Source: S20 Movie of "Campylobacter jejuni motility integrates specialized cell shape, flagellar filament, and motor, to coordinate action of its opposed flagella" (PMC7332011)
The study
C. jejuni carries one flagellum at each pole. Its filament is normally built from two nearly identical flagellins: a short FlaB part next to the cell, then a longer FlaA part. The authors label the filaments with fluorescent dye, film cells at high speed, and compare strains to ask how the two flagella, the cell shape and the two flagellins contribute to swimming.

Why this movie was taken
It shows live cells of a mutant (strain 81-176 background, ΔflaAB::flaA S397C) whose filaments are made only of FlaA, with no FlaB. A cysteine in FlaA lets a DyLight maleimide dye label the filaments (presumably DyLight 488, green); FM 4-64 stains cell membranes (red). The colours are inferred from the methods, and the medium is not stated. Single view, two-colour overlay, apparently epifluorescence. Area 13.0 × 10.4 µm (65 nm per pixel); 380 frames over 0.95 s, about 2.5 ms per frame. No clock or scale bar is visible in the first and last frames.

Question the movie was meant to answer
What shape do the filaments have, and how do they move, when they are built from FlaA alone?

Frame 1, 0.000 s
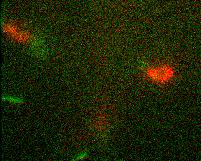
*Campylobacter jejuni* swims with a rotary motor at each pole, where a flexible hook passes torque to a helical filament. In wild-type cells, other work shows that the lagging filament pushes from behind while the leading one often wraps back around the cell body, so both can contribute thrust. That depends on filaments stiff enough to hold a helix yet flexible enough to wrap. This mutant lacks the FlaB segment next to the cell, so FlaA must bear the full load from the hook outward; the experiment asks what shape such filaments take when turned.

At this instant, one FM 4-64-stained cell, partly outside the field, carries a broad, faint plume of FlaA label extending about 1.5 µm from its visible pole, roughly along the body axis. The filament is probably turning during the exposure, although defocus could also spread its signal. A second, compact cell shows only a weak FlaA trace near one pole, and a third is too faint to resolve. Two sharper FlaA segments at the field margins have no clear membrane signal beside them: they may be shed filaments or belong to cells out of view. A single frame cannot establish rotation, swimming direction or wrapping.

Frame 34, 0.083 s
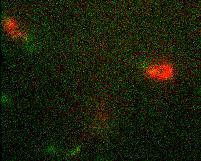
The FlaA-only filament at the visible pole of the partly cropped cell stays attached and mobile, but it is not clearly driving fast swimming. Its label shifts between a compact patch beside the pole and a broader plume. Turning by the polar motor probably causes this, although out-of-focus flexing would look similar. The cell shifts only about 0.6 µm, body first with this filament trailing, or roughly 8 µm/s, below the mean of about 16 µm/s reported for wild-type *C. jejuni* in broth, where single cells range from under 1 to about 50 µm/s [PMC10790790]. Weak thrust could explain that, but so could drift.

The other side filament behaves differently: it withdraws along its own axis by about 1 µm in 30 ms (roughly 30 µm/s) and is gone from the field by about 0.04 s, as the trailing filament of an unseen, fast-swimming cell would. A faint FlaA trace is back at the same place by 0.083 s, so that cell may already be returning.

The compact cell barely moves while its short FlaA signal wavers at the pole, so it may be stuck or getting little thrust. The lower filament now shows two patches about 1.6 µm apart, possibly successive crests of one helix. No filament visibly wraps a body.

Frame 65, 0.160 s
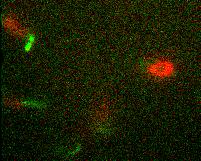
A FlaA-only cell now swims into view at a speed within the wild-type range, with a filament held out ahead of its body. What was a faint FlaA trace at the field margin proves to be the front of a filament about 1.5 µm long, with its FM 4-64-stained body behind. It returns along the line on which the earlier side filament withdrew, so it is probably the same cell, which reversed out of view. The filament tip advances about 2.6 µm in 77 ms, or roughly 34 µm/s, too directed and fast for drift. The leading filament stays extended and nearly straight at this resolution rather than wrapping the body. The unseen rear flagellum probably supplies the push, though this view cannot exclude pulling by the front one.

The partly cropped cell hardly advances. Its diffuse FlaA plume resolves into a sharp segment, about 1.1 µm long, angled steeply away from the body axis and held within a few degrees from about 0.133 to 0.160 s. Because it looks the same every 2.5 ms, its motor has probably paused or the filament has caught on the glass, with the filament also moving into focus; it is not wrapped. The compact cell shifts only about 0.2 µm sideways.

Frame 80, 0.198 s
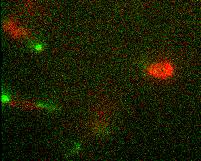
The swimming FlaA-only cell now brings its rear pole into view, showing that the earlier unseen rear flagellum exists. A concentrated FlaA signal enters behind the FM 4-64-stained body, which is about 1.7 µm long, while the other filament stays extended ahead, unwrapped. The cell advances steadily, about 0.9 µm in 38 ms (roughly 24 µm/s), so fast swimming continues without visible wrapping. The rear filament probably pushes, but its shape is still cropped and the front one's contribution remains unknown. Without wrapping, a leading filament turning in the same sense as the rear one could oppose it, but rotation sense is not resolved here.

The partly cropped cell's filament holds its steep angle, turning only slightly until 0.191 s, then becomes a compact FlaA spot beyond the pole, nearly in line with the body, by 0.198 s. Such an abrupt change suggests renewed motor rotation or release from a snag, swinging the filament on its hook; the spot may be part of it seen end-on. Its body hardly moves. Beside it, a faint FM 4-64 haze appears at the field margin from about 0.175 s, probably another cell passing out of focus. The compact cell stays in place.

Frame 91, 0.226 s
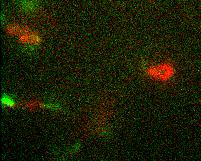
The partly cropped FlaA-only cell now swings its leading filament back against its body as it starts to advance, which looks like the beginning of wrapping. The compact FlaA spot ahead of the pole at 0.198 s sweeps back beside the body by about 0.216 s, then fades and partly overlaps the FM 4-64-stained pole. The front pole moves about 0.6–0.7 µm in 28 ms but the rear end only about 0.3 µm, so part of this is the body tilting into the focal plane and the true advance is probably nearer 10 µm/s. Thrust has probably begun to resume, favouring renewed motor activity over a passive swing. An unwrapped rear flagellum could be pushing while motor torque and drag bend the front one backward. No coil around the body is resolved, so simple folding remains possible.

The swimmer with filaments at both ends slows instead: it gains perhaps 0.3–0.4 µm, mostly by 0.208 s, then nearly stalls. Its rear filament reverses its tilt between 0.208 and 0.216 s, suggesting that it still turns, while its front filament stays extended. Opposing thrust or a motor switch could explain the stall. The hazy cell passing at the margin is now followed by a FlaA haze, probably its trailing filament. The compact cell stays put.

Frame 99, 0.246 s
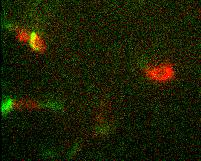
The leading FlaA-only filament of the partly cropped cell now probably wraps the body. After the faint overlap at the front pole, FlaA brightens there from about 0.236 s, then sharpens into a band roughly 1.2 µm long that crosses the FM 4-64-stained body obliquely. A helical turn over the surface would look like this, although one projected view cannot exclude a filament folded across the cell. If it is wrapped, FlaB is not strictly required for this step. The cell turns somewhat and advances about 0.6 µm in 20 ms, near 30 µm/s, so it does not stall as the filament changes position. Faint FlaA behind the body may be the rear flagellum providing thrust.

The cell with two extended filaments remains stalled, perhaps slipping back about 0.2 µm. Its rear filament reverses tilt again between 0.238 and 0.243 s, so its motor probably still turns without producing net progress; opposition from the unwrapped front filament remains possible. The compact cell stays put.

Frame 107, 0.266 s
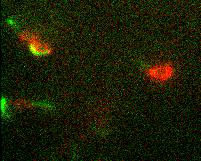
The wrapped FlaA-only filament now turns around its cell body, which strengthens the case for wrapping over a static fold. Its FlaA band crosses the FM 4-64-stained body at 0.246 s, shrinks to a patch on one flank by 0.253–0.256 s, crosses again by 0.263 s, then curves along the opposite flank near the front pole. That is one turn in about 17 ms, or roughly 60 Hz, and the band moves smoothly from one 2.5 ms frame to the next, so a much faster, missed rotation is unlikely. The cell advances about 0.3–0.4 µm in 20 ms (15–20 µm/s). Its rear filament, now partly in view, changes tilt repeatedly, so both motors are probably turning and the wrapped filament may add thrust.

The cell with two extended filaments now slips backward by about 0.4 µm while the wrapped cell moves the other way, arguing against bulk drift. Its formerly leading filament is trailing and still unwrapped. A motor switch, or a shifting balance between opposing filaments, could explain this; the short distance does not establish a lasting reversal. The compact cell stays put.

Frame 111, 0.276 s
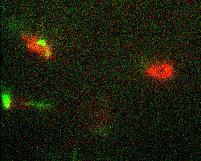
The wrapped FlaA-only filament makes another half turn around its cell, strengthening the case for rotation over a static fold. Its label lies along one flank at 0.266 s, crosses the FM 4-64-stained body by 0.271 s, arches over the other flank at 0.273 s, then appears as two patches, one on that flank and one near the front pole. Two patches are what a helix winding in and out of view would give. Half a turn in about 8–10 ms fits roughly 50–60 Hz. The body advances about 0.2 µm while its front pole swings sideways by a similar distance, perhaps because the body counter-rotates against motor torque. Its rear filament blurs and fades, through turning or defocus.

The other two-filament cell keeps slipping backward slowly, by about 0.2 µm in 10 ms, so its reversal has not stopped. Its unwrapped filament stays extended, while FlaA at the opposite pole shifts sideways, becomes more compact and begins to overlap the end of the membrane signal, probably because that filament is turning or folding on its hook. The compact cell stays put.

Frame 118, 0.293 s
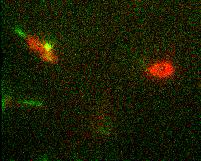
The wrapped FlaA-only filament completes about one more turn around its advancing cell. FlaA starts as patches on one flank and near the front pole, shifts toward the opposite flank by 0.281 s, crosses mid-body at 0.286 s, then regains nearly its starting pattern by 0.291–0.293 s. One turn in 15–17 ms supports roughly 60 Hz. The body advances about 0.3 µm (near 18 µm/s), while its rear filament sharpens into a straight, roughly 0.9 µm segment along the body axis. The rear filament probably pushes as the wrapped one turns, but their separate contributions cannot be measured. FlaA alone therefore appears able to sustain wrapped rotation.

The two-filament cell speeds up its retreat, about 0.7 µm in 17 ms, mostly after 0.281 s, so the slow backward slip has become a clear reversal. FlaA at its new front spreads, compacts and leaves the field, while the trailing filament stays extended. The compact cell stays put.

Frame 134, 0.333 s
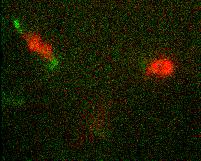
The wrapped FlaA-only filament now comes off its cell body as the cell reverses, so wrapping looks reversible without FlaB. FlaA still crosses the body at 0.301 s, lies near one flank at 0.306 s, then fades to a trace at the pole by 0.313 s. It reappears along the opposite flank at 0.321 s, bulges clear of the membrane by 0.326 s and sits beyond the pole at 0.333 s. Meanwhile the cell advances about 0.2 µm, stalls near 0.306–0.313 s, then backs up about 0.4–0.5 µm (roughly 20 µm/s). A motor switch probably loosened the wrap and turned this pole into the trailing end; drag during backward motion would also help pull the filament free. The opposite filament, now leading, keeps changing tilt but remains unwrapped.

The other two-filament cell backs out of the field: its trailing filament moves steadily about 1.2 µm in 40 ms (30 µm/s). That makes its reversal sustained, with this extended filament probably pushing. The compact cell stays put.

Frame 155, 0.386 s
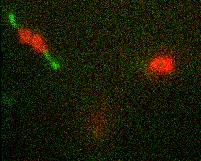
The FlaA-only cell that unwrapped its filament now re-extends it behind the body, so unwrapping is complete, but backward swimming soon slows. The compact FlaA patch at the trailing pole swings sideways as a hooked filament at 0.341 s. By 0.351 s it lies outward near the body axis, about 1.3 µm long, and it stays there. FlaA alone therefore makes a filament that recovers an extended form after bending. After that the filament swings smoothly from one side of the body axis to the other over about 50 ms, which would be only about 10 Hz if it is half a turn and far slower than the wrapped rotation.

The body backs up about 0.3 µm by 0.351 s (near 20 µm/s), then only about 0.2 µm more by 0.386 s (roughly 6 µm/s). The leading filament also changes tilt only gradually and never wraps. Both motors have therefore probably slowed, which explains the weak thrust more simply than two fast filaments opposing each other, though a nearby surface could also slow the cell.

The other swimmer's FlaA leaves the field by about 0.36 s, and a faint trace is back at the margin by 0.386 s, so it may already be returning. The compact cell shifts slowly sideways by about 0.2 µm.

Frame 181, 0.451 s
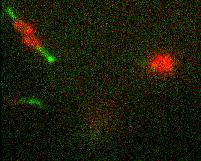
A FlaA-only swimmer enters the field again with its filament held out in front. It returns along the same line only about 30 ms after the two-filament cell left, so it is almost certainly that cell, reversed once more out of view. The filament tip advances about 2.3 µm in 65 ms (roughly 35 µm/s), and by 0.451 s a faint FM 4-64 signal follows it. The gently curved filament does not wrap, so fast swimming with an unwrapped leading filament recurs, presumably pushed by an unseen rear flagellum.

The cell that unwrapped earlier creeps backward, about 0.5 µm in 65 ms, a little faster after 0.41 s (near 10 µm/s). Its trailing filament spreads, then sharpens with a bright end by 0.441 s. It and the leading filament change direction smoothly, over tens of milliseconds, so both motors are probably turning slowly. The body outline shifts from two lobes to a kinked shape, as a helical cell rolling against motor torque would. Slow motors fit its slow progress, though surface drag remains possible. The compact cell stays put.

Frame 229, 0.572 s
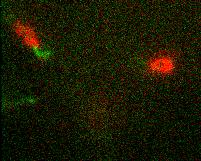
The returning FlaA-only swimmer reverses again, and its front filament stays extended and unwrapped throughout. It advances about 1.2 µm, slowing until about 0.51 s, then backs up about 1.4 µm between 0.531 and 0.572 s (near 35 µm/s). Its roughly 1.6 µm FM 4-64-stained body and the rear FlaA at the margin come briefly into view, supporting its identity as the earlier two-filament cell. Motor switching probably drives this repeated reversal, but rotation sense is unresolved. Since this filament becomes the trailing one without unwrapping, reversal here does not require a wrapped state.

The cell that unwrapped earlier stalls, with little net movement. Its formerly straight trailing filament bends sideways near the pole by 0.491 s and then holds the same hooked shape for about 80 ms, frame after frame, so it is not turning: its motor has probably paused, or the filament is held on the glass. A bend this close to the cell is where FlaB would normally lie, so a softer FlaA base could let the filament fold there, though this movie alone cannot show that. FlaA at the opposite pole fades, perhaps out of focus. The compact cell moves back slightly, by about 0.1 µm.

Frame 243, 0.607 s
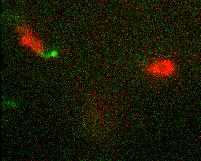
The FlaA-only cell that had stalled starts swimming again in the opposite direction, with its curved, formerly trailing filament now leading. Its body barely moves until about 0.59 s, then advances roughly 0.2 µm toward that pole in 13 ms (near 16 µm/s). The filament changes just before and during this restart: the bend, fixed until about 0.589 s, straightens toward the body axis, tips to the other side at 0.597 s, becomes a compact patch in line with the pole by 0.602 s, then swings sideways by 0.607 s. Such large changes within a few milliseconds after a long still period mean that the filament is turning again, so motor restart or switching probably drives the cell forward. A similar compact patch preceded the earlier wrapping, but FlaA still lies beyond the pole, so wrapping has not visibly begun. The rear filament, now too faint to follow, may supply the push.

The other swimmer keeps backing out, its filament tip withdrawing about 1.2 µm in 35 ms (near 35 µm/s). Its filament stays extended and trails, consistent with pushing, so this second reversal is also sustained without visible wrapping. The compact cell shifts about 0.2 µm.

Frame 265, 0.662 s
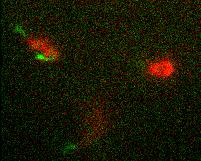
The FlaA-only cell now appears to begin wrapping its leading filament a second time, so the first episode was not a one-off. The filament shifts between a sideways hook, a compact patch and a faint spread ahead of the pole until 0.634 s, contracts to a spot at the pole by 0.644 s, then folds back. By 0.662 s, it lies along one flank for about 1.2 µm, its bright end pointing rearward. No crossing of the FM 4-64-stained body is visible yet, so this is folding or early wrapping.

The body first gains about 0.3 µm, nearly pauses from 0.617 to 0.634 s, then advances about 0.6 µm in 28 ms (near 22 µm/s) as the filament folds. The rear filament, visible again, stays extended and changes tilt; it probably pushes while motor torque and drag bend the front one back.

The other swimmer leaves the field. The faint third cell shows FlaA near one pole from 0.634 s, probably a filament entering focus, while its body and the compact cell stay put.

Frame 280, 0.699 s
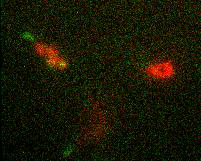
The FlaA-only cell completes a second wrap as it keeps advancing, so the folding at 0.662 s was indeed the start of wrapping. FlaA draws in from one flank by 0.674 s, crosses the FM 4-64-stained body at 0.682 s, and reaches the opposite flank by 0.687 s. It crosses obliquely again at 0.692 s, with a bright spot probably marking part of the helix seen nearly end-on, then lies mainly near the front pole. This sequence fits a helix winding and turning around the body. The first flank-to-flank passage takes about 25 ms, but the return across the body from 0.689 s takes only about 8 ms, close to the first episode's rate, so the filament was probably still tightening onto the body until then.

The body advances about 0.7–0.8 µm in 37 ms (near 20 µm/s). The rear filament spreads, then sharpens along the body axis; it probably turns and pushes, with any thrust from the wrapped one unresolved.

The third cell's polar FlaA fades, then returns at a steeper angle, through turning or defocus. The compact cell stays put.

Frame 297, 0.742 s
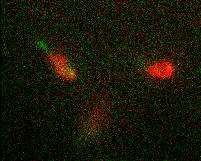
The wrapped FlaA-only filament now turns steadily around its cell, so the second wrap is fully established. FlaA lies along one flank at 0.707 s, on the opposite flank at 0.714 s, arches back over the FM 4-64-stained body by 0.722–0.727 s, and repeats this alternation by 0.742 s. Two turns in about 35–37 ms give roughly 55 Hz, close to the first episode, followed smoothly at 2.5 ms per frame. The slower first passage therefore probably reflected a wrap still tightening. The label stays on the front half to two-thirds of the body, as expected for a filament anchored at the leading pole.

The body advances about 1 µm in 43 ms (near 23 µm/s), and its rear filament stays extended while repeatedly changing tilt. Both motors are probably turning in a compatible way, but the thrust from each remains unresolved.

The third cell's polar FlaA sharpens, shrinks to a spot, then nearly disappears, through turning or defocus. The compact cell stays put.

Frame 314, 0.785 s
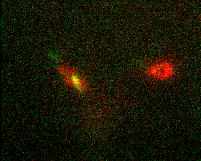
The wrapped FlaA-only filament keeps turning around its cell, and this second wrap has now lasted about 100 ms, roughly one and a half to two times as long as the first, so FlaA alone can hold a working wrap without FlaB. FlaA lies on one flank at 0.742 s, brightens on the opposite flank at 0.749 s, and returns to the first by 0.762 s. It then crosses the FM 4-64-stained body as a bright spot at 0.770 s, dims to a trace toward the front pole at 0.777 s, probably as the helix passes beneath the body, and crosses again at 0.785 s. Turns of 18–20 ms give about 50–55 Hz.

The cell advances about 1.1 µm in 43 ms (near 25 µm/s). Its extended rear filament keeps changing tilt, but without a regular beat that would give its own turning rate, so the two motors cannot be compared. Over the whole second wrap, the body axis itself sways slowly, roughly every 40 ms, which could be the helical body rolling against the turning filaments.

The third cell fades along with its polar FlaA, probably by leaving focus. The compact cell stays put.

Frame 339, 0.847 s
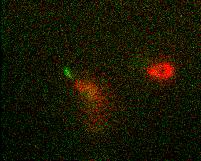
The FlaA-only cell keeps swimming with its front filament wrapped, so this second wrap has now lasted about 160 ms. The wrapped FlaA brightens over the FM 4-64-stained body at 0.785 s, fades to a trace along one flank, and brightens again at 0.805 s and, on the other flank, at 0.827 s. One turn takes about 20 ms (roughly 50 Hz), as before. A weaker crossing follows at about 0.845 s, where the next turn should bring it, so the filament is still wrapped and turning although the front half of the cell is blurring, probably because that end is leaving focus.

The body advances about 1.4 µm in 62 ms (near 22 µm/s). Its rear filament changes tilt, most sharply at 0.817 s, then sharpens, so it probably still turns and pushes.

The swimmer's front now overlaps the hazy third cell, without visible slowing; contact is unproven, as they may lie at different depths. The compact cell stays put.

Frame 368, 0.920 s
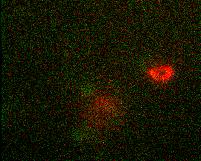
The FlaA-only swimmer keeps going in the same direction without reversing, and its front filament is still wrapped as it leaves the focal plane. The FlaA spot crosses the FM 4-64-stained body again at 0.862–0.870 s, about 20 ms after the last crossing, so the wrap has held and turned for nearly 190 ms. A fainter crossing near 0.902 s may be the same filament, but by then the body is too blurred to be sure. The body and trailing filament keep advancing at 20–23 µm/s while they can be followed, so thrust has hardly changed. The front half blurred first and the rear filament only after about 0.882 s, as expected for a cell swimming obliquely out of focus. Until then the rear filament alternates between tilted and compact, so it probably still turns and pushes. The earlier unwrapping came with a reversal; here none occurs while the wrap persists.

FlaA appears beside the overlapping third cell from 0.882 s, sharpens by 0.895 s, then spreads. It does not advance with the swimmer, so it is probably the third cell's filament returning to focus, although the merged membrane signals leave its owner uncertain. The compact cell stays put.

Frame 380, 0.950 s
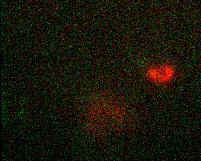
The FlaA-only swimmer has now gone too far out of focus for its motors or filaments to be followed, so the movie ends without showing whether its second wrap is released. Its FM 4-64 signal merges with the third cell's into one haze that shifts only slightly, so neither continued swimming nor a stop can be measured. The swimmer's trailing FlaA is lost after about 0.930 s. The FlaA beside the third cell also fades by 0.935 s, probably through defocus. A very faint patch on the forward side of the haze at 0.940–0.945 s could be FlaA from either cell and is not evidence of wrapping. The compact cell stays put.

Taken together, these FlaA-only filaments could stay extended while leading or trailing, and one wrapped, turned at an apparent 50–60 Hz, unwrapped and wrapped again. FlaB is therefore not strictly required for wrapping, but without a wild-type comparison this movie cannot show whether its loss weakens thrust or makes wrapping less reliable.

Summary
*Campylobacter jejuni* swims with a rotary motor at each pole, whose torque passes through a flexible hook to a filament, here built from FlaA alone. Two FlaA-only cells swam actively. One was probably already backing out at the start, returned by 0.160 s with its leading filament extended, stalled near 0.23 s, backed out by about 0.36 s, returned by 0.451 s and reversed again near 0.52 s: a darting run about every 0.15 s, without visible wrapping. In the other, the leading filament folded back from about 0.216 s, lay across the body by 0.246 s and turned around it at about 60 Hz. As this cell reversed near 0.31–0.33 s, the filament came off and by 0.351 s trailed behind. Its filaments then turned only slowly, backward swimming slowed, and from about 0.49 to 0.59 s the filament held one hooked shape while the cell stalled. It began turning again just as the cell restarted, folded back (0.644–0.662 s) and stayed wrapped from 0.682 to at least 0.870 s, turning at about 50–55 Hz. The cell advanced at about 20–25 µm/s until it left focus. The rear filament probably pushed, and motor switching probably drove the reversals, but neither rotation sense nor separate thrusts were resolved. A compact cell rocked in place.

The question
The movie answers this partly. FlaA-only filaments look short (about 0.9–1.6 µm visible), extended and straight or gently curved, as at both poles at 0.386 s. One hooks near the pole, where FlaB normally lies, yet recovers. They show less than a clear full wave, whereas a wild-type trailing filament in another movie of this study shows about 2 µm of labelled, visibly wavy filament; that is one cell, and defocus could hide length here. Helical pitch and handedness are not resolved. Movement is clearer: filaments lead or trail unwrapped, and in one cell fold back, cross the body (0.246 s) and alternate flanks (0.699–0.785 s) at 50–60 Hz, followed frame by frame. FlaB is therefore probably not essential for wrapping. That fits other movies of this study, where filaments with FlaB along their length wrap poorly and all-FlaA filaments stretch more under flow. Whether losing FlaB changes thrust or wrapping frequency needs many cells.

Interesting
1. One swimmer reached roughly 35 µm/s with its leading filament unwrapped, no slower than the wrapped cell. The front motor might idle, or its filament might oppose too weakly to matter. In the same study, unwrapped and wrapped *cheY* mutants swam at similar speeds in thin medium, so this need not be a FlaA-only effect. The speeds are fairly sure, the cause is not. Tracking many wild-type and FlaA-only cells at several viscosities, with rotation sense resolved, would test this.

2. Both wraps followed a still period: the filament held one angle (about 0.13–0.19 s and 0.49–0.59 s), began moving as the cell restarted, then folded back. Rotation itself may start wrapping, as in the study's paralysed filaments, which do not wrap; its *cheY* mutant still wraps, so switching is not required. Unwrapping came with a reversal, so switching may release the wrap. Confidence is moderate, from one cell. Stopping and restarting the motors should reproduce the wrap without a reversal.

3. The compact cell shifts sideways by up to 0.7 µm near 0.48 s, returns by the end, and its outline changes, while the hazy third cell does not follow it. It may be tethered by one end and rocked by a motor, though Brownian motion or local flow is possible. Confidence is low; disabling the motors (*motAB* deletion) should stop active rocking.

